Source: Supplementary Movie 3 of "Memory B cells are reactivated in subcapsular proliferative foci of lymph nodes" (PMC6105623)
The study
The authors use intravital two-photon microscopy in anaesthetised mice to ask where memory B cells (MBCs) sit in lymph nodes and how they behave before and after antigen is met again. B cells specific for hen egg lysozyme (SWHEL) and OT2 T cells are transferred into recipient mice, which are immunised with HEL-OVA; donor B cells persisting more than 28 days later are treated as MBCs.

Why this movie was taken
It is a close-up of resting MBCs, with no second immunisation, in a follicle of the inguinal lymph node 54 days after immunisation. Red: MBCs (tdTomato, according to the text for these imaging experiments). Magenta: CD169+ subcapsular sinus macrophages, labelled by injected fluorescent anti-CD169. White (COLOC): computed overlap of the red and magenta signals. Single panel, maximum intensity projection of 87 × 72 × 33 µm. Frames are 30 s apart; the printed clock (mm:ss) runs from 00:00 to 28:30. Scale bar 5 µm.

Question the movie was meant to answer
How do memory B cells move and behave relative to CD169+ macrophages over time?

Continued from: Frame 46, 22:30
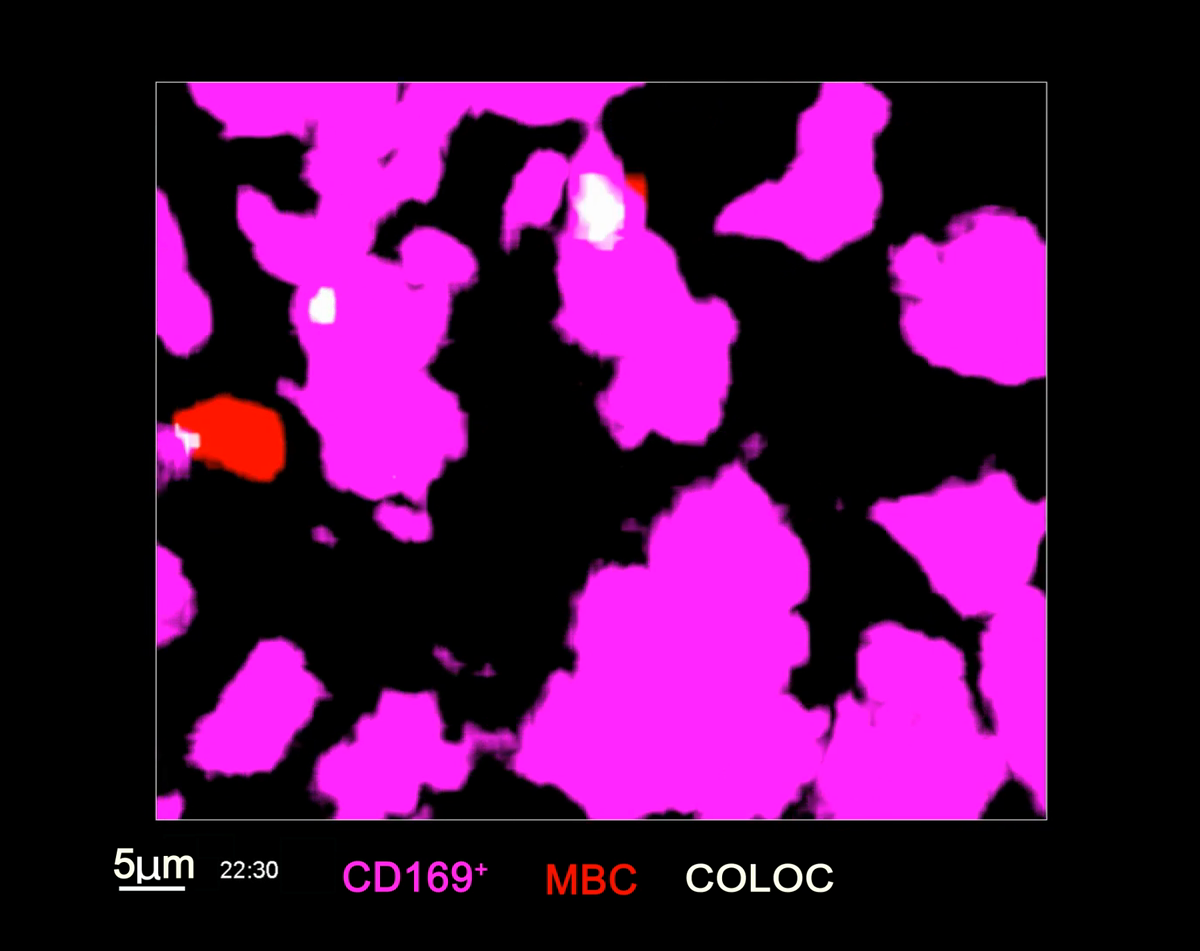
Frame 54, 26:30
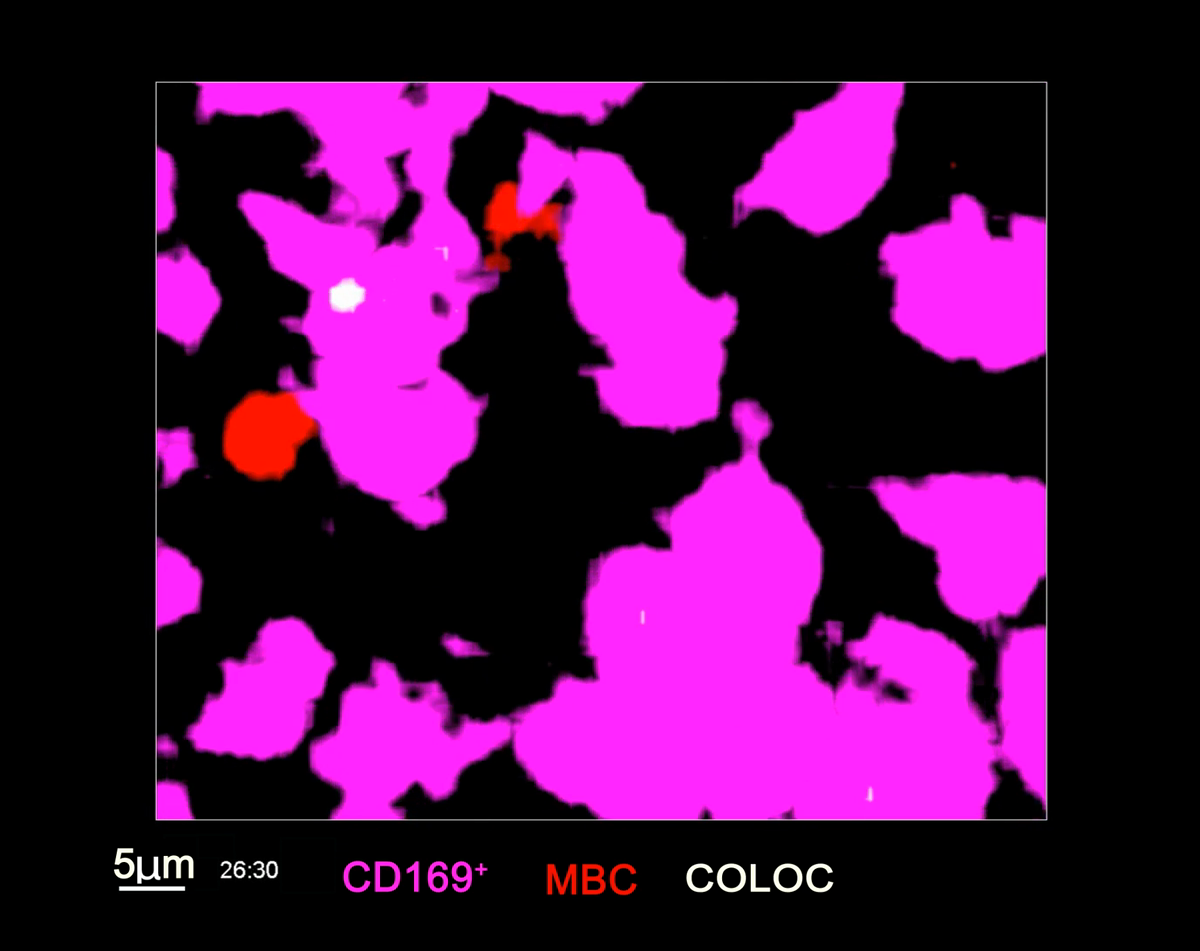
The second MBC crosses its macrophage and leaves by the opposite side, repeating the first cell's crawl-and-release behaviour without lasting arrest. Its broad overlap persists at 23:00, and by 24:00 most of its body has emerged at the macrophage's tip, with small overlaps touching this cell and the cluster above. It then works past the neighbouring small CD169+ piece, overlapping it at 25:30 with body showing on both sides, and by 26:30 it curls around that piece's lower end, its overlap gone. Its split outline suggests that it is squeezing around the piece, with thin connections poorly resolved.

The first MBC remains nearly in place but probes both sides. From 23:30 to 24:30 it reaches the elongated macrophage while its rear stays within a micrometre of the lobe, all but bridging the two macrophages. It then pulls back and overlaps the lobe at 25:00–25:30. By 26:30 it has left the lobe, after about eight minutes beside it, and presses a blunt prong against the elongated macrophage. Repeated extension and retraction probably reflects competing actin-driven fronts. The specks inside it at 23:00 do not persist, so membrane transfer remains unsupported. The long-standing patch stays with its macrophage.

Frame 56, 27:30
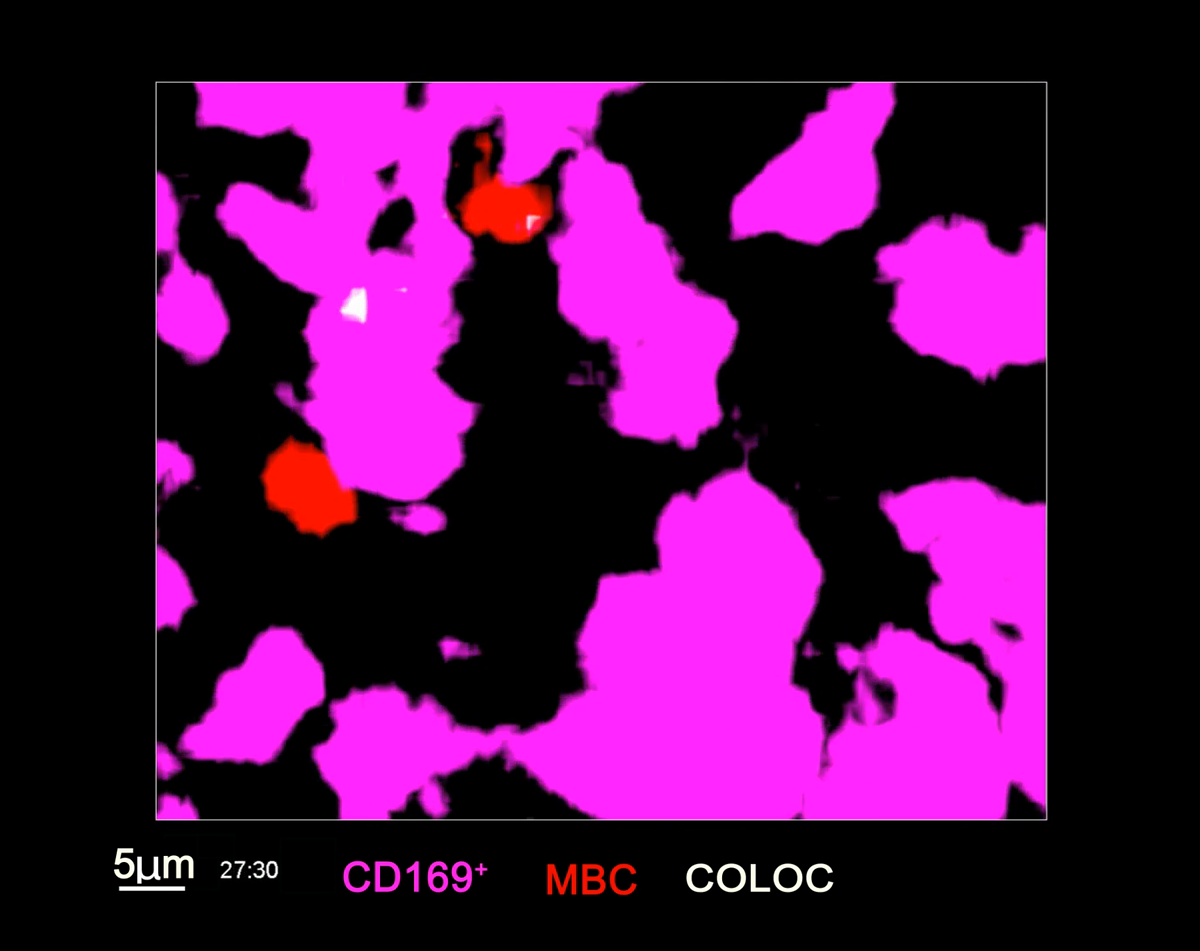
The first MBC ends its long pause and crawls along the elongated macrophage, so its renewed contact becomes a moving visit. By 27:00 the probing prong has been absorbed into a rounded body lying broadly against the macrophage's flank. By 27:30 the cell has slid about 5 µm toward the macrophage's lower end, well beyond the shared tissue drift, and its contacting side follows the macrophage's contour. No overlap appears, so it probably travels beside the macrophage rather than over it. One front seems at last to have stabilised, using the macrophage surface as a guide.

The second MBC holds its position under the small CD169+ piece. It cups the piece with two arms at 27:00, then gathers into a compact body with a thin strand reaching up beside it, either a retracting tail or a new probe. This supports one cell squeezing around the piece. The overlap speck stays small, consistent with light contact. The piece now joins the cluster above, but at 19:30 it was joined to the neighbouring macrophage as well, so which cell it belongs to is unclear.

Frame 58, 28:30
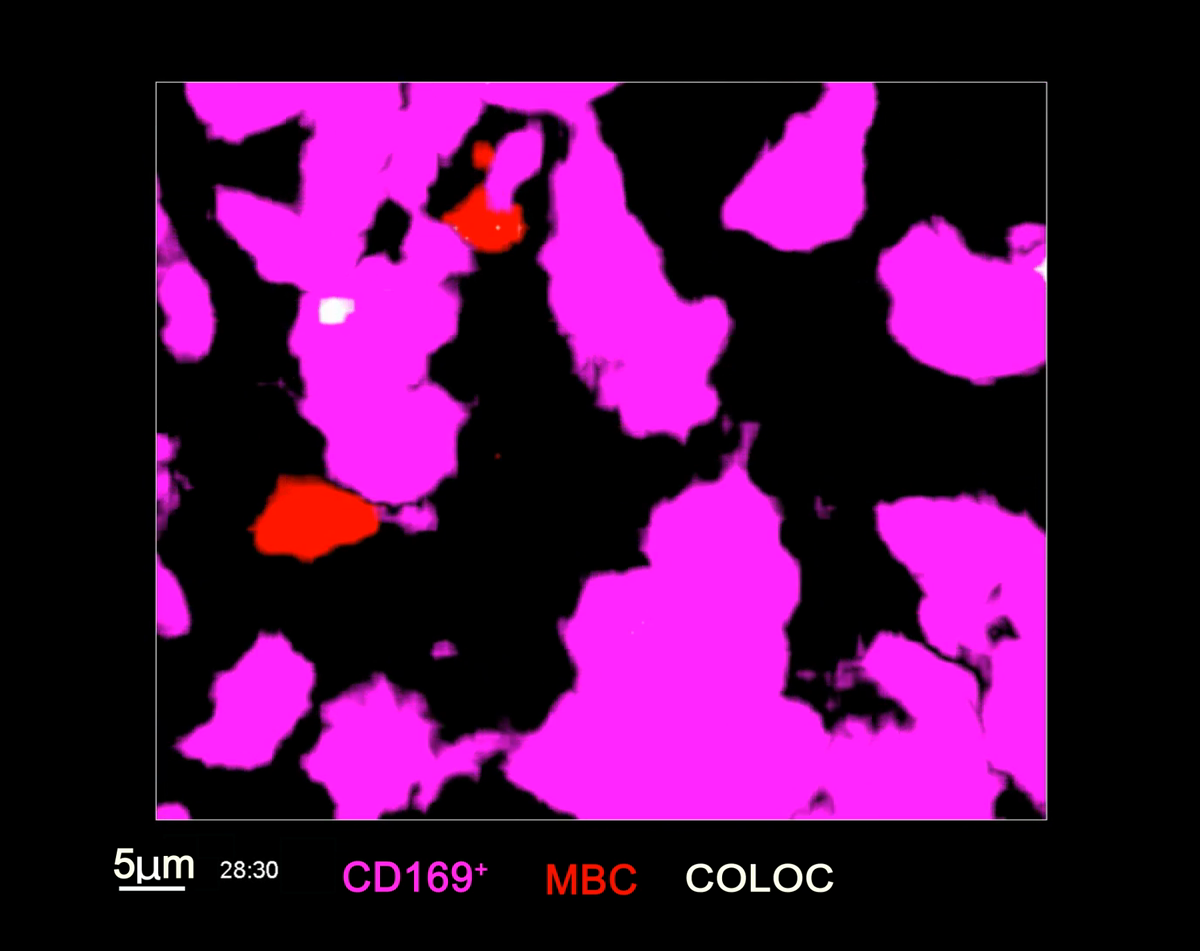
The first MBC rounds the lower end of the elongated macrophage, still patrolling by following a macrophage surface. At 28:00 it bends around the macrophage's end, a front extending beneath it toward the small CD169+ fragment there. By 28:30 it is a wedge about 10 µm long with its tip at that fragment and only part of its flank close to the macrophage. Probably actin-driven protrusion probes the next contact while the rear is drawn along; no overlap appears.

The second MBC stays cupped under its small CD169+ piece and now also borders the elongated macrophage's upper flank. Its thin strand breaks into a separate spot, probably joined by an undetected neck, and the overlap specks are too small to show firm engagement. The piece has separated from the cluster above.

The long-standing patch persists, consistent with retained material. Over 28 minutes, these resting MBCs repeatedly visit, cross and leave macrophages; the first stalled beside one for about eight minutes yet still moved on. That could let them survey for returning antigen, although antigen sampling itself was not visualised.

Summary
CD169+ macrophages form a fairly stable, gapped layer that can hold lymph-borne antigen, and resting MBCs patrol it 54 days after immunisation. The first MBC appears at 01:00, slides along one macrophage, and leaves by 04:30. It engages another from about 05:30, moves around it, and hands over to a neighbour by 10:30. It leaves that cell by 13:30 and crosses the elongated macrophage around 15:30. It touches two more macrophages, reaching the second at about 18:00, and then stalls beside that second cell's lobe until 26:00, moving only about 3 µm net. From 27:00 it slides along the elongated macrophage and rounds its end by 28:30. A second MBC slides along and crosses its own macrophage between 21:30 and 24:00, then curls around a small CD169+ piece. Actin-driven protrusion, rear contraction and transient adhesion probably power these moves. The patrol would place antigen-specific cells repeatedly beside possible antigen depots, although sampling was not visualised.

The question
Resting MBCs visit CD169+ macrophages repeatedly, crawling along or across them and often passing directly to the next. Spells of continuous visible overlap last up to about five minutes. The longest stay, about eight minutes beside one lobe, shows only brief, small overlaps and ends with the cell moving on, so no permanent arrest is seen. Broad overlap is clear at 06:00 and 15:30; 21:30 shows the first MBC stalled with barely any overlap while another slides along a macrophage. At 14:30 the MBC shows on both sides of a macrophage lobe with no overlap marked on it, so the overlap signal probably takes depth into account, though blur still prevents proof of membrane contact. The movie answers the question clearly for the tracked MBC, but only partly for MBCs generally: few cells enter and identities are sometimes uncertain. It cannot show antigen transfer, attraction to macrophages, whether the cells lie on the follicle or sinus side, or the effect of rechallenge. Sizes follow the printed scale bar; the stated field would make them about 30% larger. In another study, recently formed memory-like B cells interacted with these macrophages from the sinus, showed raised calcium on contact and sometimes took up CD169+ material (PMC9072412); neither is shown here.

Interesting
A tdTomato–CD169 overlap patch about 2–3 µm across stays with the elongated macrophage from 00:00 to 28:30, before and after an MBC crosses it. It could be engulfed or attached MBC material (moderate confidence), or autofluorescence. Fainter patches that flicker in other macrophages, without a visible MBC beside them, leave both possibilities open. Spectral controls in mice without tdTomato cells, z-sections and electron microscopy would test this.

The first MBC stalls beside one macrophage lobe for about eight minutes, extending and retracting fronts and nearly bridging to the elongated macrophage at 23:30–24:30. Unstable polarity or weak adhesion to the lobe could explain this (moderate-to-low confidence). Actin and myosin reporters, with integrin blockade, could separate these.

Contact alone does not set the first MBC's speed. Averaged from 30 s steps, it travels at about 8 µm/min in the first gap, 4 on its first prolonged partner, 3 while over the next and 9 across the elongated macrophage, but only 2 during the stall with little overlap. Macrophages may differ in adhesion or in what they display (low confidence, one cell, two-dimensional tracking). Three-dimensional tracking of many MBCs, compared with randomised paths and macrophage depletion, would test this.

